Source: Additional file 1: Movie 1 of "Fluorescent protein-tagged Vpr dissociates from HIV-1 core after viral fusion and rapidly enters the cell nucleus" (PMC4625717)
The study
The authors make HIV-1 pseudoviruses carrying two fluorescent labels, let them enter cultured cells, and use live imaging to follow the labels during and after fusion of virus with cell.

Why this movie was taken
It is a live overview of many cells with bound virus. The cells are CV-1 (African green monkey kidney) expressing TVA950, the receptor for the avian sarcoma and leukosis virus (ASLV) envelope protein carried by the particles. Green is YFP-Vpr, a viral protein used as the core label; YFP is dimmer at acidic pH. Red is Gag-imCherry, which supplies free mCherry as a viral content marker; a particle that fuses releases it. Particles with both labels look yellow. The area around the nucleus is autofluorescent. Virus was bound in the cold, and entry was started with warm buffer at 37 °C. No fusion inhibitor is mentioned. Single panel, confocal; the caption says one image every 4 s; printed clock 0.0 to 45.0 min. Scale bar 50 µm.

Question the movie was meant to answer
Where in the cells are the green and red signals, and how do they change over time after warming?

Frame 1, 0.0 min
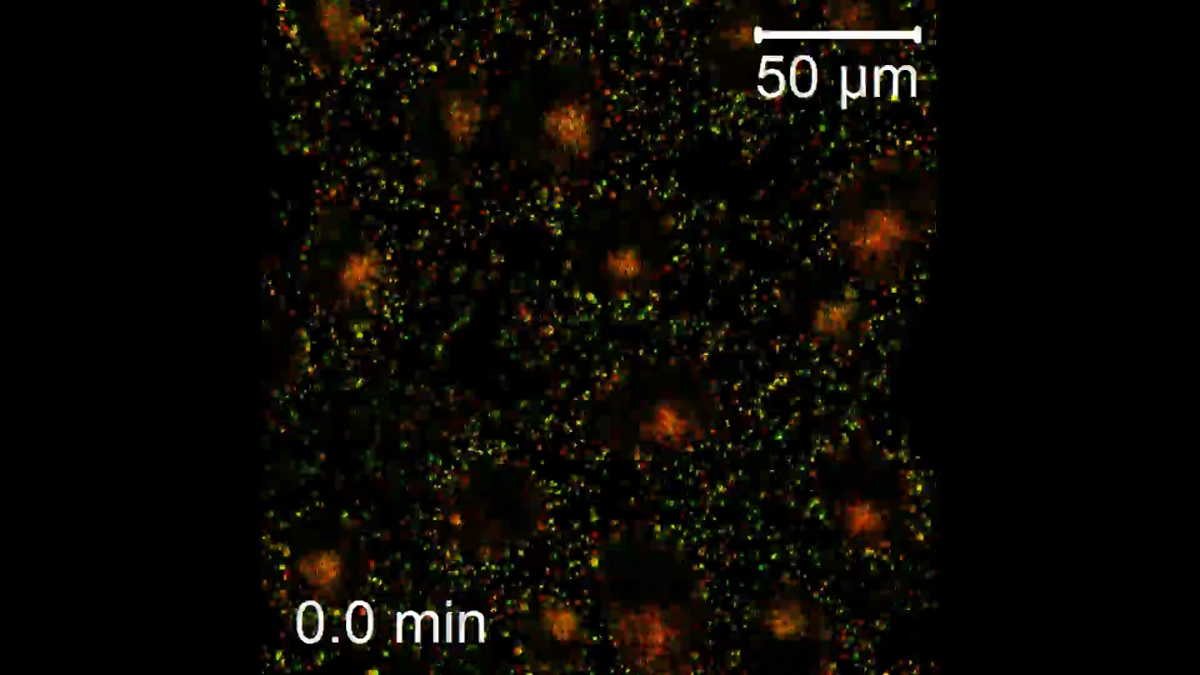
These CV-1 cells carry TVA950, the receptor that lets HIV-1 pseudoviruses wearing the ASLV envelope protein attach. In other work, receptor binding primes this envelope at neutral pH, the particle is endocytosed, and endosomal acid then drives the final refolding that merges viral and endosomal membranes. Each particle reports on that sequence. Free mCherry, cut from Gag during maturation, should escape through a fusion pore and be diluted in the cytosol, whereas YFP-Vpr marks the core and should dim if an unfused particle's interior acidifies. The experiment asks where each label goes once warmth restarts membrane traffic and fusion.

At time zero, the cells appear to be at the prebound stage. Hundreds of separate puncta lie scattered over them, without clear gathering around the nuclei, as expected when cold has permitted binding but blocked uptake. Many puncta carry both labels, so those particles still hold their content. Others show mainly one label; this probably reflects uneven incorporation or weak signal, and cannot be read as fusion before warming. The larger diffuse patches are perinuclear autofluorescence, probably from lysosomes and other organelles, and the smooth dark areas beside several of them are probably nuclei. Later mCherry changes near these patches will need cautious reading.

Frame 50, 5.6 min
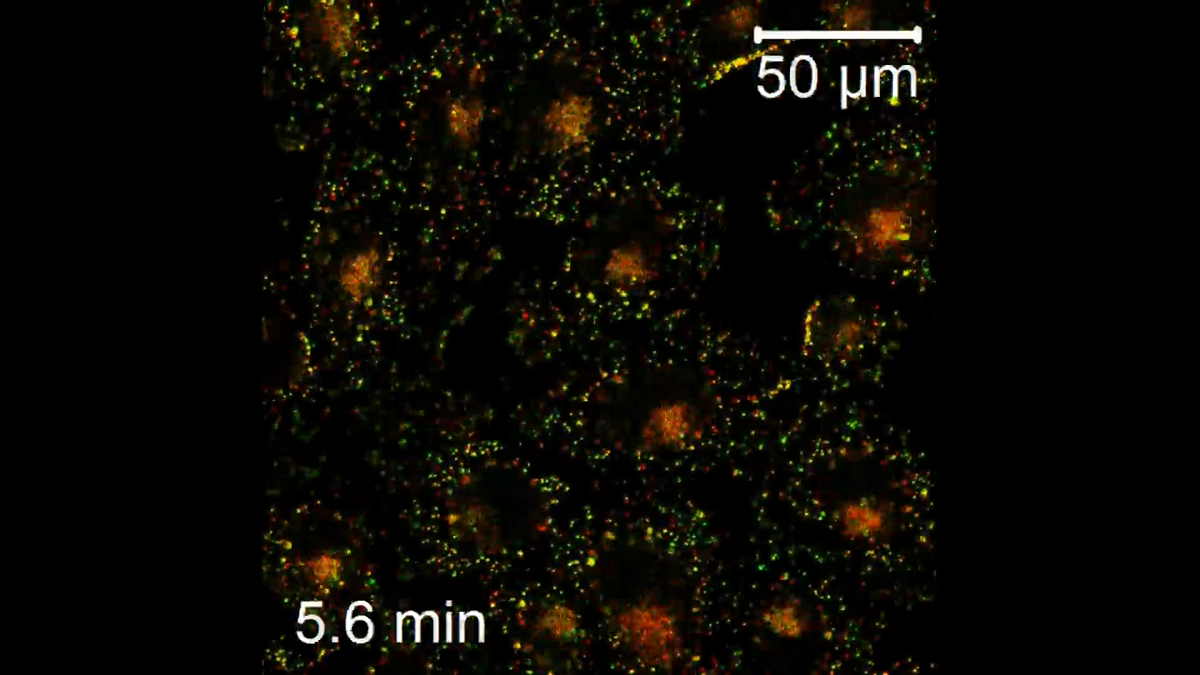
Rewarming has set the cells themselves in motion before it produces any clear change in the viral labels. Two or more neighbours near the upper right pull their margins back, opening a particle-free gap between them. Most of this happens within the first minute, and the gap widens more slowly until about 2.5 min, then largely holds. Bound viruses travel with the retreating surface and crowd into narrow bands along the cell edges. The particles in these bands still carry both YFP-Vpr and mCherry, so crowding, not fusion, explains their brightness. The cause is probably actomyosin tension returning in lamellae whose adhesions and microtubules were weakened by cold, perhaps helped by the flow of added buffer.

Elsewhere, most puncta remain scattered and many still hold both labels. Uptake may have begun, but virus has not gathered around the nuclei. Puncta showing mainly YFP-Vpr cannot yet be called fused, since similar ones were present at the start.

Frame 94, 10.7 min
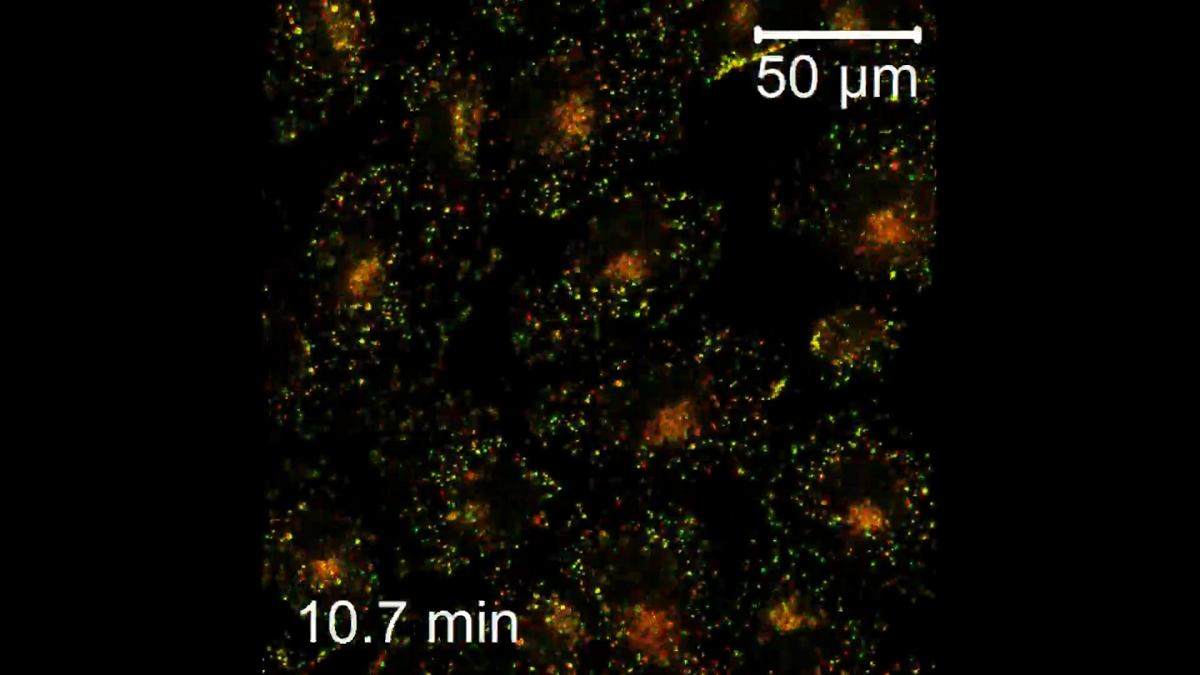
The cells keep contracting, and now in several places rather than just around the first gap. In the upper left, neighbours draw apart and particle-poor lanes open between them, most clearly in the last two minutes of this interval. The perinuclear region of one cell there stretches along the retreating edge. The small cell beside the original gap also becomes more compact: its edge band of virus shortens and curls until particles outline much of the cell. Actomyosin tension is still the likely cause, and a response lasting this long makes buffer flow a weaker explanation.

Because bound or newly internalised virus moves with its cell, this crowding alone can make particles look more central. Some puncta lie nearer the autofluorescent patches, which would also fit early endosomal transport, but the frames cannot separate the two. Many puncta still carry both YFP-Vpr and mCherry, with no clear population-wide loss of either. Widespread content release is therefore not evident by 10.7 min, although isolated fusions could be missed at this scale.

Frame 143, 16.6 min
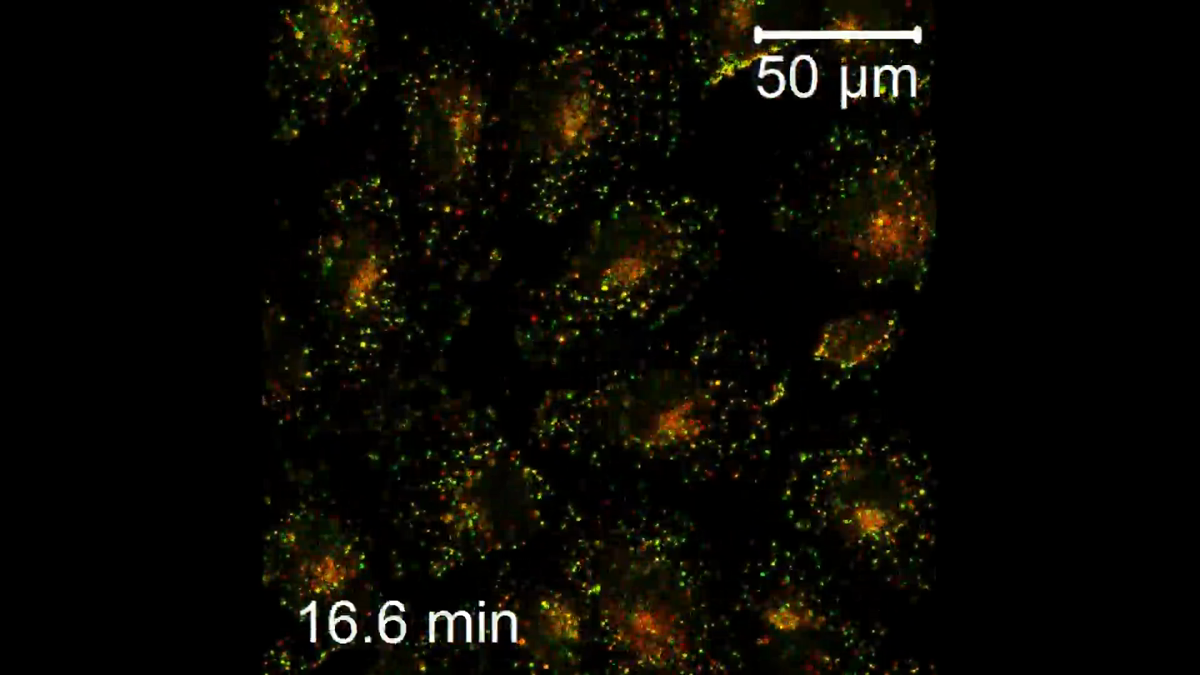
Several cells now show a faint diffuse signal over and beside the smooth regions taken to be nuclei. It was barely detectable at the start of this interval and grows about one and a half times by 16.6 min, most clearly in the central, lower-left and large right-hand cells. The YFP and mCherry signals rise there by nearly equal amounts, so the haze cannot be assigned to one label. It could be label leaving fused particles: mCherry spreading through the cell, with YFP-Vpr shed from cores and carried into nuclei, since Vpr is a known nuclear protein. In CV-1/TVA950 cells, ASLV particles fuse with a half-time of about 3 min once their endosome acidifies (PMC4065388), so some fusion is expected by now. But a contracting cell also thickens, and extra autofluorescence or out-of-focus virus would raise both signals together, as here. YFP rising alone within nuclear outlines would favour Vpr.

Contraction continues but slowly. The upper-left cell narrows, and the small isolated cell changes from rounded to a pointed spindle outlined by virus. Its edge particles still carry both labels, as do many elsewhere, so much of the virus remains unfused. Puncta away from nuclei become fewer, while those close by hold steady; cell shrinkage still confounds any reading of endosomal transport.

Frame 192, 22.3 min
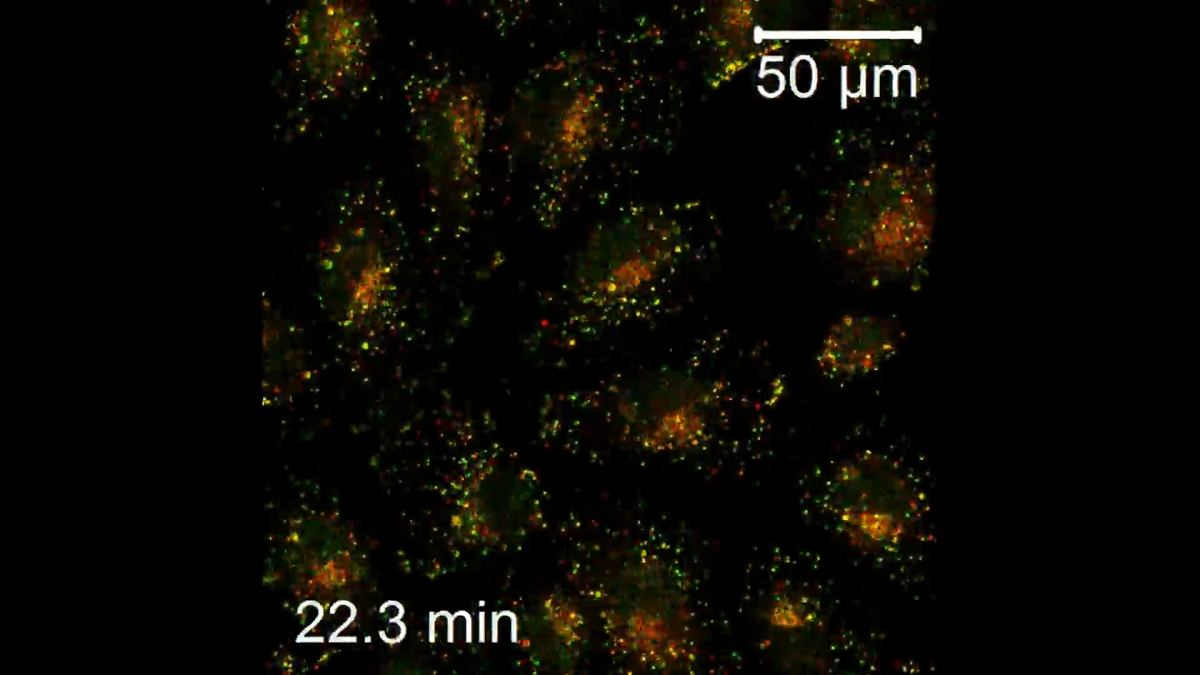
YFP-Vpr now appears to be entering nuclei in some cells, the first population-level sign that fusion has delivered cores into the cytosol. Diffuse signal within nuclear outlines has risen by nearly half for YFP since 16.6 min. mCherry there also rose at first but levels off at about 20 min, and YFP alone keeps climbing. The lower-left, lower centre-left, central and upper-left nuclei now look distinctly YFP-rich, while others still show a mixed haze. Thickening or a focus shift can explain the shared early rise but not this separation. Vpr shed from cores after fusion is probably being imported and concentrated in nuclei; the small mCherry rise may be released content, autofluorescence or out-of-focus virus.

Virus is also redistributing. Particles far from nuclei fall from about 660 to 570, whereas those near nuclei hold at about 430, and a few larger spots carrying both labels appear beside nuclei, probably endosomes holding several unfused particles. The small isolated cell loses its pointed outline, and its edge band of virus breaks into puncta scattered across the cell. Uptake would explain this, but rounding of the cell could contribute. Many particles keep both labels, so fusion is far from complete.

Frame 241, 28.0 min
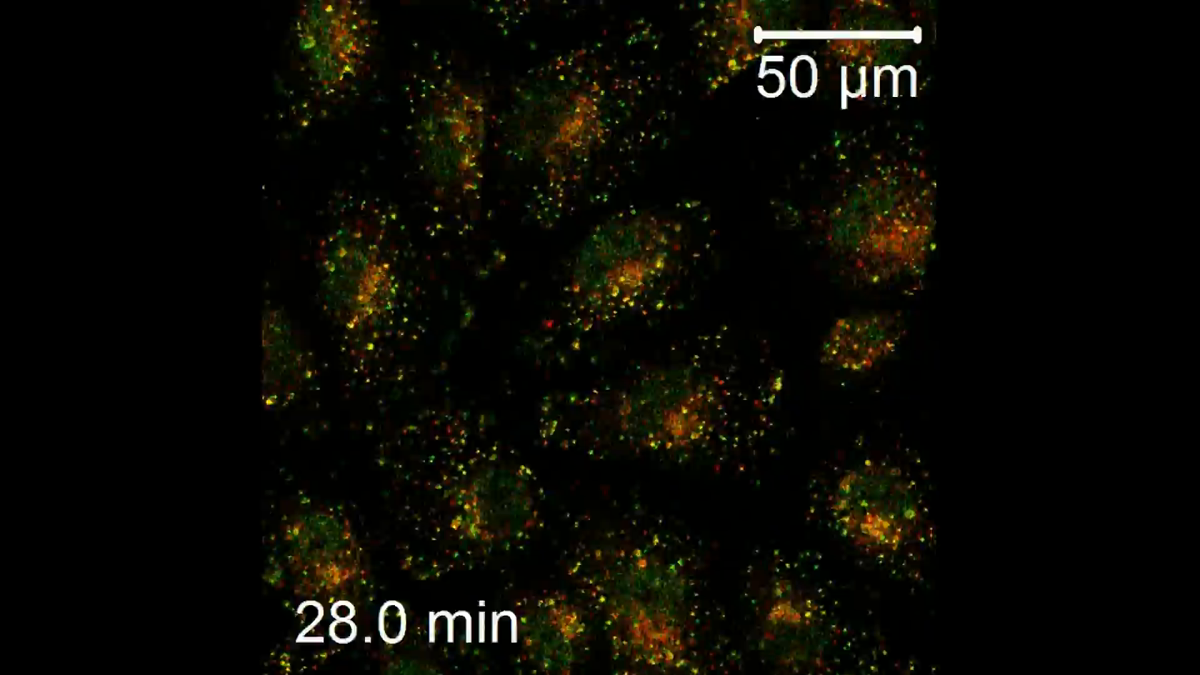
YFP-Vpr keeps accumulating in nuclei, so fused cores are probably still releasing Vpr and the cells importing it. The diffuse signal now fills nuclear outlines in most cells, including the central, left and lower-left ones, and rises steadily by about a third over this interval. Diffuse mCherry over the same nuclei stays flat, which separates a specific YFP-Vpr rise from the mixed haze seen earlier. Because most cells have nearly stopped contracting, thickening is now an even weaker explanation. The increase is uneven: the upper-centre nucleus brightens little and the lower centre-left one remains faint, perhaps because fewer particles have fused there. The absence of a further mCherry rise is consistent with dilution of released content.

Peripheral virus continues to thin while the number of particles close to nuclei barely changes, so the tighter perinuclear pattern comes largely from loss at the periphery. The edge band near the top right breaks into clumps, and spots carrying both labels persist beside nuclei. Endosomal gathering of unfused particles is likely for some of them. Their persistent YFP-Vpr argues against strong acidification inside these particles, but many dual-labelled puncta remain and fusion is clearly incomplete.

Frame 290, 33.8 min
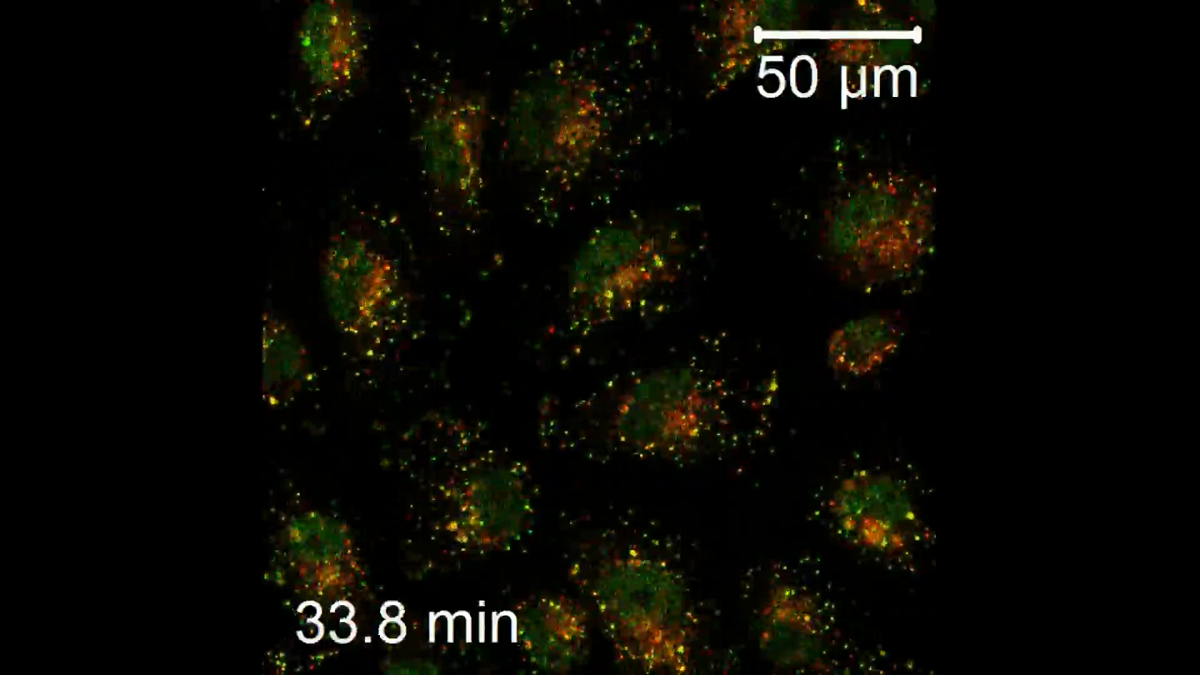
Most cells now hold YFP-Vpr inside clearly outlined nuclei, so import of Vpr, probably shed from fused cores, is keeping ahead of any loss. Nuclear signal rises as fast as at any time so far, by about another 30%, and stops at the nuclear border. In the bottom-centre cell it leaves a darker patch, perhaps a nucleolus, which favours label within the nucleus over haze above it. The upper-centre and lower centre-left nuclei, which had lagged, now fill visibly, though more weakly than most neighbours. These cells therefore seem delayed or less heavily infected rather than resistant. The small isolated cell also shows nuclear YFP-Vpr, ringed by puncta.

Peripheral virus is thinning: the particles spread above the large right-hand cell fall by about half, and those beyond the central cell also become fewer, while particles persist beside nuclei. Inward endosomal transport may contribute, but fusion with loss of both labels, bleaching or movement out of focus could too. Dual-labelled spots still crowd the perinuclear regions, so many particles have kept their mCherry. No matching diffuse mCherry rise is visible.

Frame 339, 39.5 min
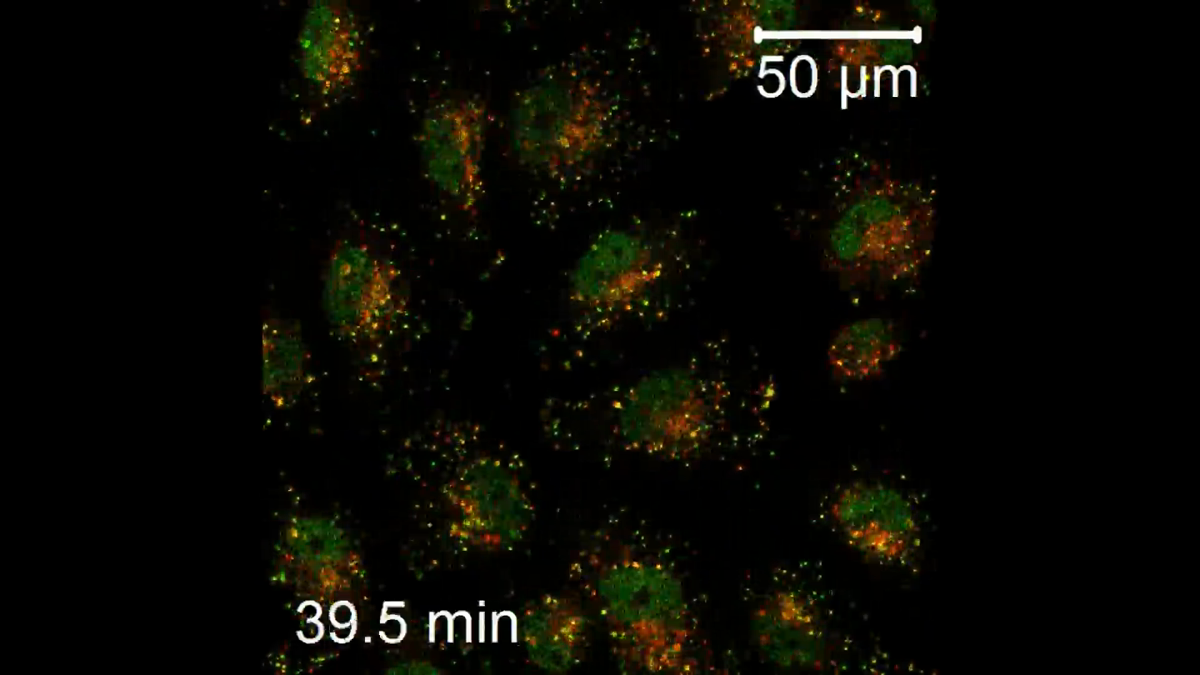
YFP-Vpr continues to build up in nuclei, only a little more slowly than before. Clear gains are seen in the central cell, the bottom-centre cell and the large cell at the right, whose nucleus now stands out with an indentation facing the perinuclear patch. The brightest nucleus, in the cell at the upper-left corner, stops rising at about 37 min, so the cells are reaching different stages. Darker spots, probably nucleoli, are visible inside several nuclei, which strengthens the case that Vpr is in the nucleoplasm rather than in haze above it. Import of Vpr shed from fused cores probably continues, though uneven brightness shows that cells differ in how much they have received.

Unfused virus may also be changing. Beneath the nucleus of the lower centre-left cell, mCherry-dominant spots that were already present become more prominent, and the patches of the bottom-centre, lower-right and small isolated cells shift in balance toward mCherry as their YFP fades. In similar experiments, HIV-1 particles that failed to fuse kept their mCherry while YFP-Vpr slowly dimmed, attributed to increasingly acidic endosomes (PMC3739801). That fits here, although autofluorescence could contribute. Many other puncta still carry both labels, and mCherry shows no diffuse rise.

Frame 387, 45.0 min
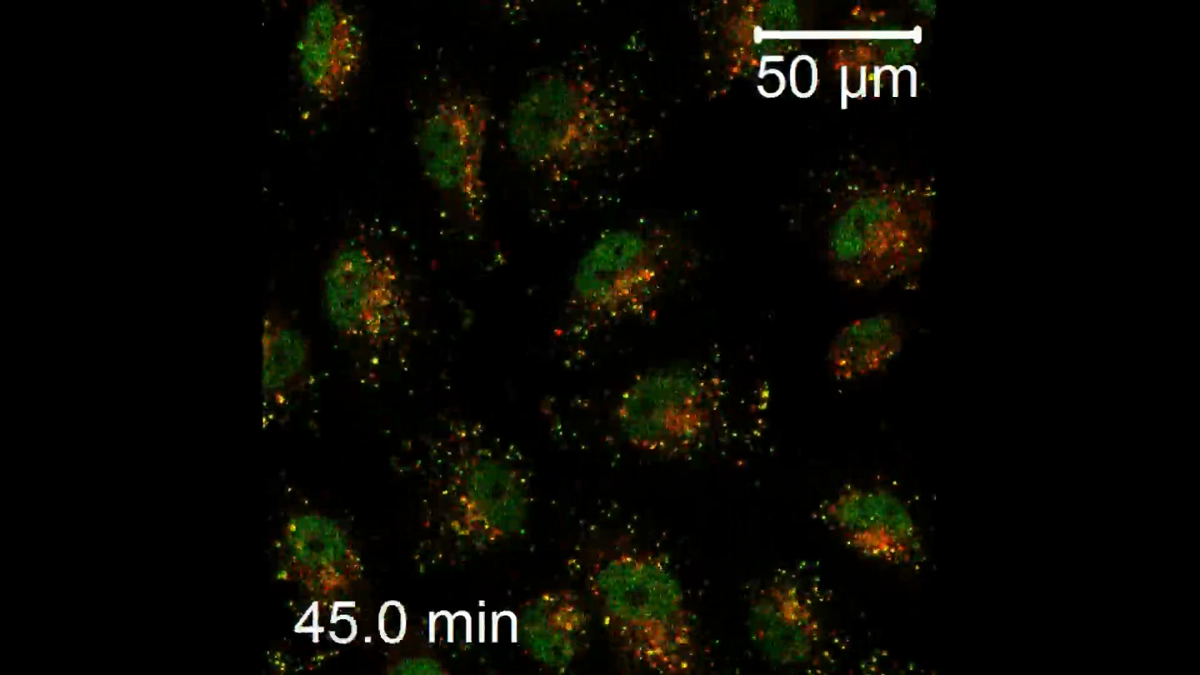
Nuclear YFP-Vpr is still rising, but more slowly, by about 10% over this interval, suggesting that import of Vpr from fused cores is slowing or is increasingly offset by loss or bleaching. Cells differ: the upper-left-corner and bottom-centre nuclei have levelled off, while the lower-right and large right-hand ones keep brightening. Dark spots, probably nucleoli, stay in place inside several nuclei, including the central, lower-left and bottom-centre ones, supporting Vpr in the nucleoplasm. The upper-centre and lower centre-left nuclei remain among the dimmest, about half as bright as the brightest, so the cells still differ in how much Vpr they have received.

Peripheral particles keep thinning, most clearly above the large right-hand cell, while dual-labelled virus persists near nuclei: many particles remain unfused. The mCherry-dominant spots beneath the lower centre-left nucleus stay in place, fluctuating in brightness. The patches of the lower-right and small isolated cells shift further toward mCherry, which fits acidification but may include autofluorescence. Diffuse mCherry over nuclei does not rise, consistent with released content being diluted. In the same study's 3D views, nuclear YFP-Vpr is seen in a permissive cell but not in one given the fusion inhibitor R99, so the link from fusion to nuclear Vpr has support beyond this movie, which contains no such control.

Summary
TVA950 on CV-1 cells captures pseudoviruses carrying ASLV envelope protein. In other work, receptor binding primes this protein and endosomal acid completes fusion. At 0 min, particles are scattered over the cells, and many carry both YFP-Vpr and mCherry, as expected for bound, unfused virus. Warming first makes the cells contract: margins retract within a minute, and gaps widen between neighbours mainly over the first 20 min, carrying virus with them. A faint haze over nuclei builds from about 10 min in both labels equally, so it may be thickening or released label. From about 20 min only YFP keeps rising, and by 22 min it is recognisable in several nuclei. By 33.8 min most nuclei hold it, and it still rises, more slowly, at 45 min. Vpr shed from fused cores is probably imported and retained there. Meanwhile distant puncta fall from about 1,000 to 300, while those near nuclei stay near 400. Punctate YFP and mCherry both roughly halve; whole-field mCherry drops by about a quarter but whole-field YFP changes little. This fits mCherry being diluted and YFP moving to nuclei, although bleaching could contribute. Many remaining particles keep both labels, while some perinuclear areas shift late towards mCherry.

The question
Both labels begin in puncta across the cells (0.0 min), apart from perinuclear autofluorescence. YFP-Vpr then appears diffusely in nuclei, faintly at 22.3 min, in most cells by 33.8 min and most distinctly at 45.0 min. mCherry stays mainly in puncta and perinuclear areas; over nuclei it shows only a weak early haze that stops rising at about 20 min. Dual-labelled puncta become fewer at the periphery and persist near nuclei. The movie answers where the labels go clearly, but why only partly. No single particle is followed through mCherry release to YFP-Vpr loss, and this movie has no fusion block. Two companion 3D views help: a cell under fusion-permissive conditions shows nuclear YFP-Vpr, whereas one given the fusion inhibitor R99 shows essentially none. That supports fusion as the source, though only one cell of each is shown. Autofluorescence also obscures perinuclear mCherry changes.

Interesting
First, YFP-Vpr leaves dark spots inside several nuclei, most clearly at 45.0 min. These are probably nucleoli, suggesting that incoming Vpr occupies the nucleoplasm but is largely excluded from them; in transfected human cells, tagged Vpr gathers around nucleoli (PMC3168423). I am fairly confident; a nucleolar marker such as fibrillarin and optical sections would test it.

Second, nuclei fill unevenly, with about a twofold range at the end: the upper-centre and lower centre-left nuclei lag and remain among the dimmest, while the one at the upper-left corner is brightest and levels off first. Cells may differ in particle number, fusion timing or Vpr import and loss. The difference is clear, its cause unknown. Counting bound particles and fusions per cell, then comparing them with nuclear YFP, would separate these.

Third, many perinuclear particles retain both labels to 45 min. Incomplete fusion is expected: in earlier work in TVA950 cells, only 9 of 45 tracked ASLV particles that reached acidic compartments fused, and the rest did not appear to reach late endosomes (PMC4065388). Some may instead be immature particles whose mCherry remains attached to Gag and cannot fully escape (PMC3739801). I am confident they persist, unsure why. Endosomal markers, a pH-sensitive envelope label and comparison with protease-inhibited virus would help.

